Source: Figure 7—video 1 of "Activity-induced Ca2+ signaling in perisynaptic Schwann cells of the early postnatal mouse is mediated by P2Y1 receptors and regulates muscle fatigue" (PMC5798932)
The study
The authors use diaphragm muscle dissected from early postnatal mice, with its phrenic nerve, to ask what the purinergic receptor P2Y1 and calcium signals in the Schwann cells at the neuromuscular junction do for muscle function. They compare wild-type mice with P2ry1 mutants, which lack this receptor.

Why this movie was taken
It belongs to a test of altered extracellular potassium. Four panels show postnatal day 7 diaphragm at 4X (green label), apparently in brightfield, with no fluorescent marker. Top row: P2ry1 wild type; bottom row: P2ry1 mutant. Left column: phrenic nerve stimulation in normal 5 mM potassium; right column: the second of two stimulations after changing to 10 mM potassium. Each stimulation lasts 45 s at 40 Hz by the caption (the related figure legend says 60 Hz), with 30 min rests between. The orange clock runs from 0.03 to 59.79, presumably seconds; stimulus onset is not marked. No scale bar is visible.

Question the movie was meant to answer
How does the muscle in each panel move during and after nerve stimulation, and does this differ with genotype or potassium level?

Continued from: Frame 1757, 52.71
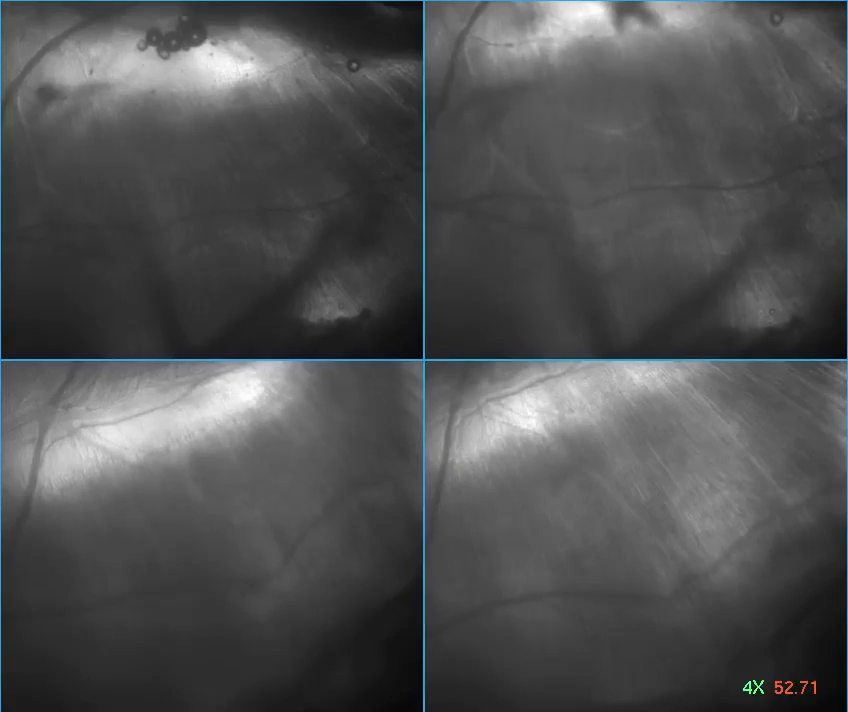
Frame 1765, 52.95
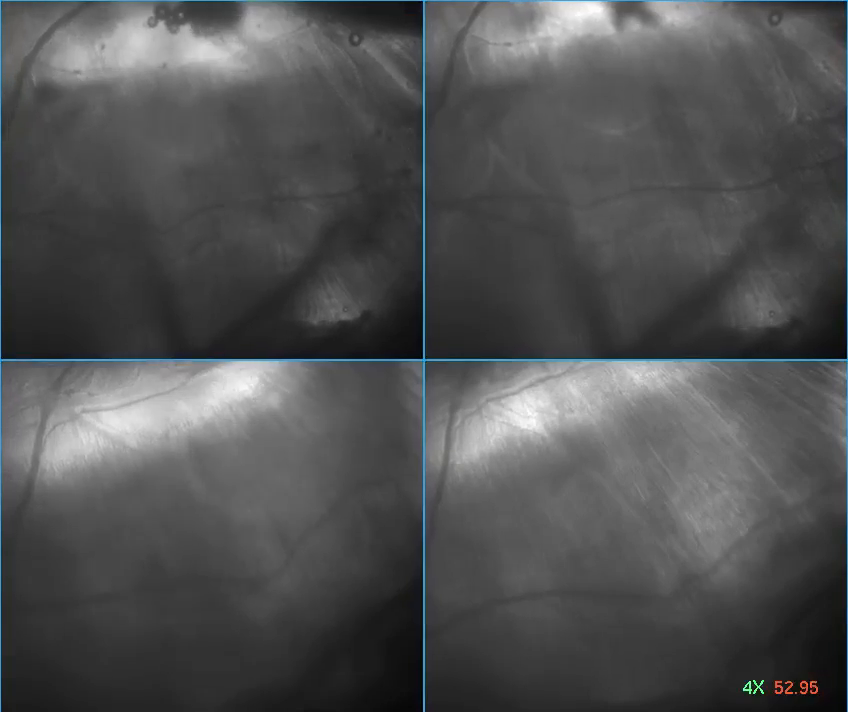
The wild-type muscle in 5 mM potassium is now relaxing, so its nerve has probably just stopped being driven. In 0.24 s its edge slides outward along the fibres by about a third of its remaining shortening, the attached bubbles move with it and its crossing strand sharpens. This is far faster than the preceding fade. It begins about 46 s after visible onset, close to the expected 45 s, which supports reading the earlier slow loss as fade during stimulation. Without new action potentials, the sarcoplasmic reticulum can pump calcium back, cross-bridges detach and the stretched neighbouring tissue re-extends the fibres.

The mutant in 5 mM starts to follow: its edge and the branch beyond shift outward, but less so far. It also contracted slightly later, so this lag probably reflects recording alignment rather than slower relaxation without P2Y1.

The wild-type sheet in 10 mM still holds its reduced shortening, as its later onset might predict. The mutant in 10 mM shows no release yet, and its small remaining displacement leaves little to release.

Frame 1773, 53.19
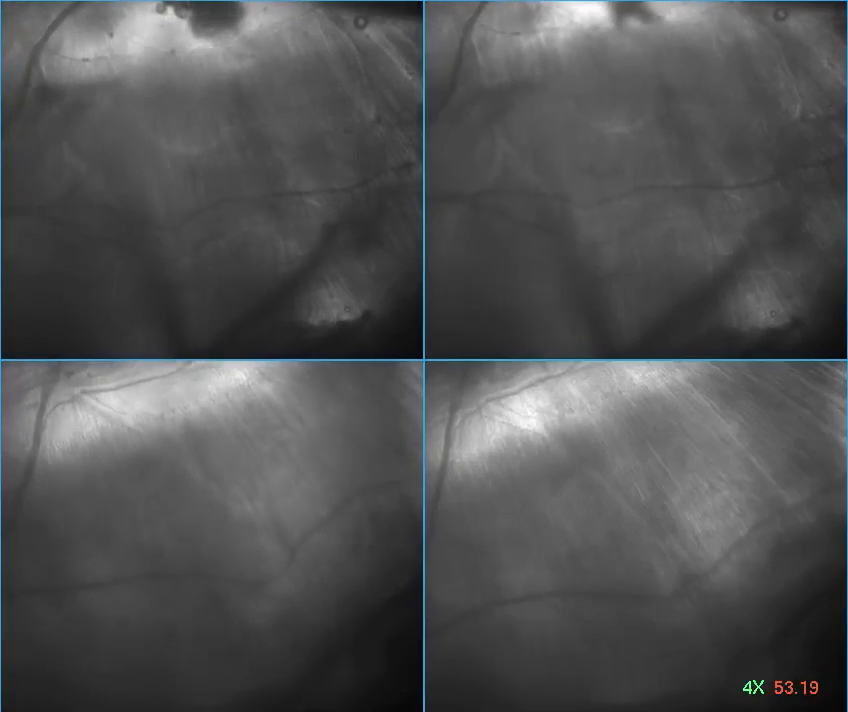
The mutant muscle in 5 mM potassium is now relaxing in earnest, so its nerve drive has almost certainly ended too. In 0.24 s its edge and the branch beyond move steadily outward, while fibre streaks and the crossing strand re-emerge as the sheet thins or returns to focus. This catching up supports the recording-lag explanation and gives no sign that relaxation needs P2Y1.

The wild-type sheet in 5 mM keeps lengthening, carrying its bubbles outward. Neither 5 mM sheet snaps back, as expected if calcium reuptake and cross-bridge detachment set the pace; in other mammals, neonatal muscle relaxes slowly because its calcium pumping is still immature.

In 10 mM, the wild-type sheet releases as well: its edge moves outward by over a third of its remaining displacement and its bright zone narrows. Active force had therefore survived the fade there, and passive stiffness alone was not holding the sheet. The release is smaller than in 5 mM because little shortening was left. The mutant in 10 mM still shows no clear release; its few active fibres may relax later or too weakly to see yet.

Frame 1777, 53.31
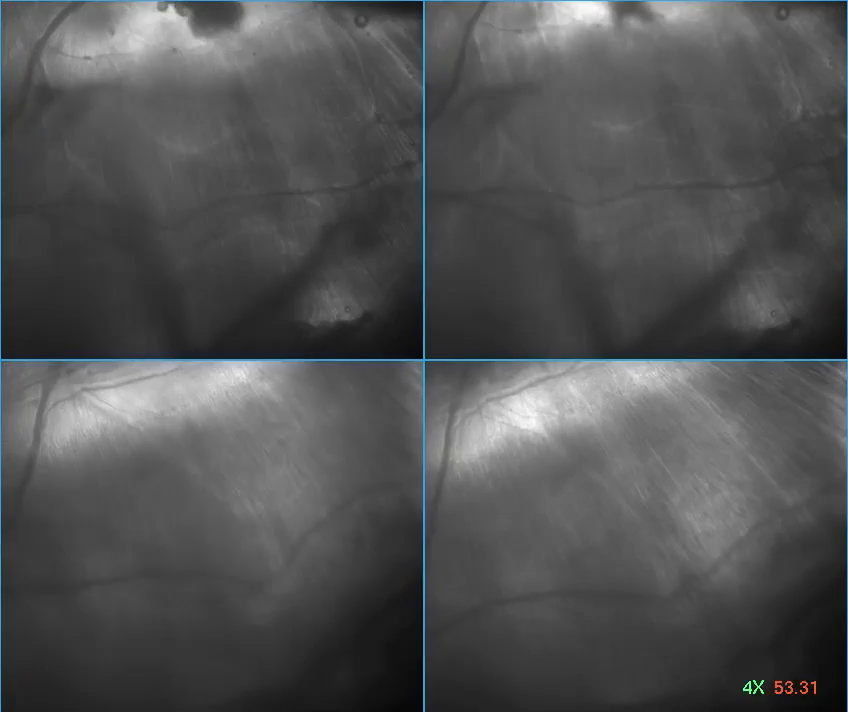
The mutant muscle in 5 mM potassium continues to relax, but only by a small step in this 0.12 s. The branch beyond its edge shifts slightly outward and more fibre streaks become visible, while its crossing strand softens rather than sharpening further. Probably the sheet is changing height as it lengthens, carrying fibres and the strand through focus differently. Strand sharpness is therefore a weaker guide to force than edge movement.

In the wild-type sheet at 5 mM, fibre streaks also become clearer but the edge barely moves, so most of its lengthening came in the preceding half second. Slowing would be expected as cross-bridges detach and the stretched neighbouring tissue loses its recoil.

The wild-type sheet in 10 mM also takes a small further step outward and its fibre pattern has become steady. The flutter stops with relaxation, as it should if it came from repeated nerve-driven contractions rather than vibration of the bath. The mutant in 10 mM has not clearly moved.

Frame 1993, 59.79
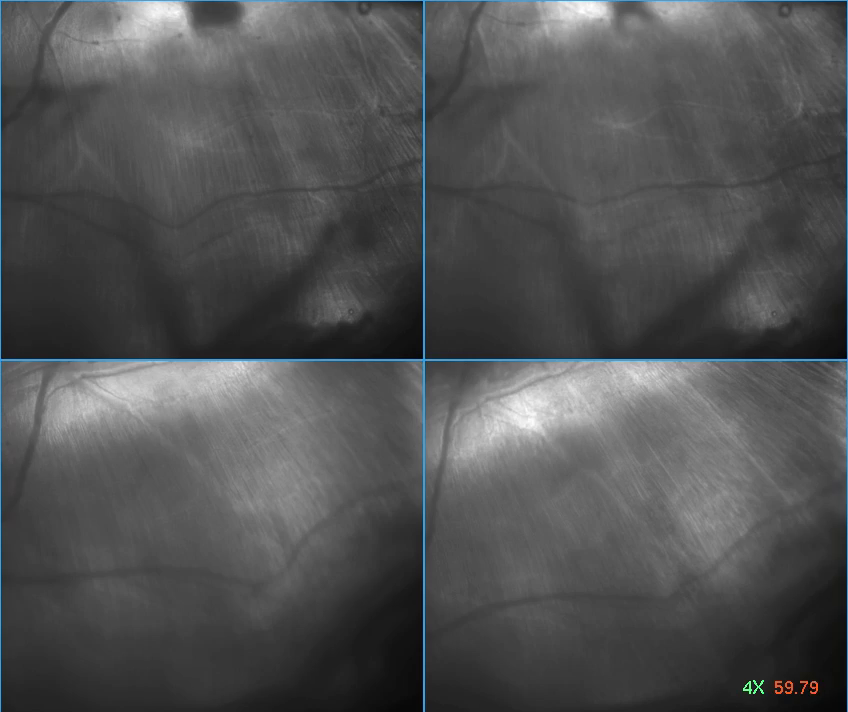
The muscles in 5 mM potassium are in a slow tail of relaxation. The wild-type crossing strand is back at its resting level, but its edge and bubbles only creep outward; the mutant sheet lengthens slowly as its fibre streaks sharpen. Tissue exposed by shortening remains in view in both, so recovery is incomplete after 6 s. Lingering calcium and cross-bridges could contribute, but viscoelastic recoil and reversal of fatigue are also plausible.

The wild-type sheet in 10 mM settles by a little more, its strand already at rest; early fade had left it little shortening to release.

The mutant in 10 mM releases too, between about 53.5 and 54.0: its fibre streaks, branch and strand make a small step and the streaks come back to their resting place. Some fibres were thus still contracting weakly until the train ended, so its nerve was being driven and its muscle largely failed to respond. Its release comes about half a second after the others, perhaps from recording alignment or slower relaxation. Loss of P2Y1 signalling may impair Schwann-cell potassium clearance, but poor recovery from the first train or partial stimulation would look similar.

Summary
Phrenic impulses release acetylcholine, fibres fire, calcium is released and cross-bridges shorten the diaphragm. Each action potential also loads potassium outside the fibre, which can silence sodium channels. All four muscles lie quiet until about 7 s. Wild-type muscle in 5 mM potassium then shortens strongly (from 7.11), and the other three contract by 7.35, the mutant in 10 mM only weakly. In 5 mM, shortening peaks at about 9–10.5 s, stays smooth as expected of fused twitches, and fades slowly to 70–75% of peak. Wild-type muscle in 10 mM fades from about 8 s to under two fifths of peak at its margin. From about 9 s until the train ends it also flutters, as if twitches no longer fuse. The mutant in 10 mM starts to lose its small contraction before 8 s; its fibre streaks give back half by about 10–12 s. Release starts at 52.8–53.2 in the other three and at about 53.5–54.0 in the mutant in 10 mM, close to the expected end of a 45 s train. Schwann-cell calcium and potassium are never measured here.

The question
Partly answered. In 5 mM potassium, both genotypes shorten strongly, fade slowly and relax alike, allowing for small timing offsets (0.03, 7.47, 52.71, 59.79). In 10 mM, wild-type muscle shortens clearly at first, about two thirds as far as in 5 mM, then loses much of that movement and contracts unsteadily (7.47 versus 30.39). The mutant in 10 mM moves at most about a sixth as far as in 5 mM, mainly on one side of the sheet, and fades quickly. Raised potassium therefore weakens both genotypes here, and far more without P2Y1. This fits a role for P2Y1 in coping with potassium, but does not prove it. There is one preparation per genotype, displacement is not force, the first 10 mM train is not shown, and partial stimulation of the nerve is not excluded.

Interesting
1. The mutant in 10 mM is weak from its first visible movement and then fades too. Its onset is too early for slow glial calcium to be the direct cause, so fibres or nerve may not have recovered from the first train despite 30 min of rest. In adult mouse limb muscle, force fails over a narrow range around 9–14 mM potassium, depending on muscle and conditions (PMC10615939, PMC8730720), so a small extra depolarisation could suffice. Confident of the weakness, unsure of the cause. Test: record both trains, stimulate the muscle directly, measure resting potentials and endplate potentials, then return to 5 mM.

2. Before stimulation, the mutant sheet in 10 mM already exposes the bright zone and branch, much as the 5 mM mutant sheet does after its tetanus (59.79). Residual shortening could leave less room to contract; a shifted field or camera position is equally possible. Low confidence. Test: film continuously through the potassium change and rest, with fixed markers and a force transducer, adding a myosin blocker.

3. Wild-type muscle in 10 mM flutters during its tetanus, with neighbouring landmarks moving in opposite directions, and stops when the train ends. Fibres or motor units probably fail and recover out of step, at the junction or in the fibre membrane. Confident of the flutter, unsure of the site. Test: voltage-image individual fibres and their endplates, with partial pump inhibition by ouabain.

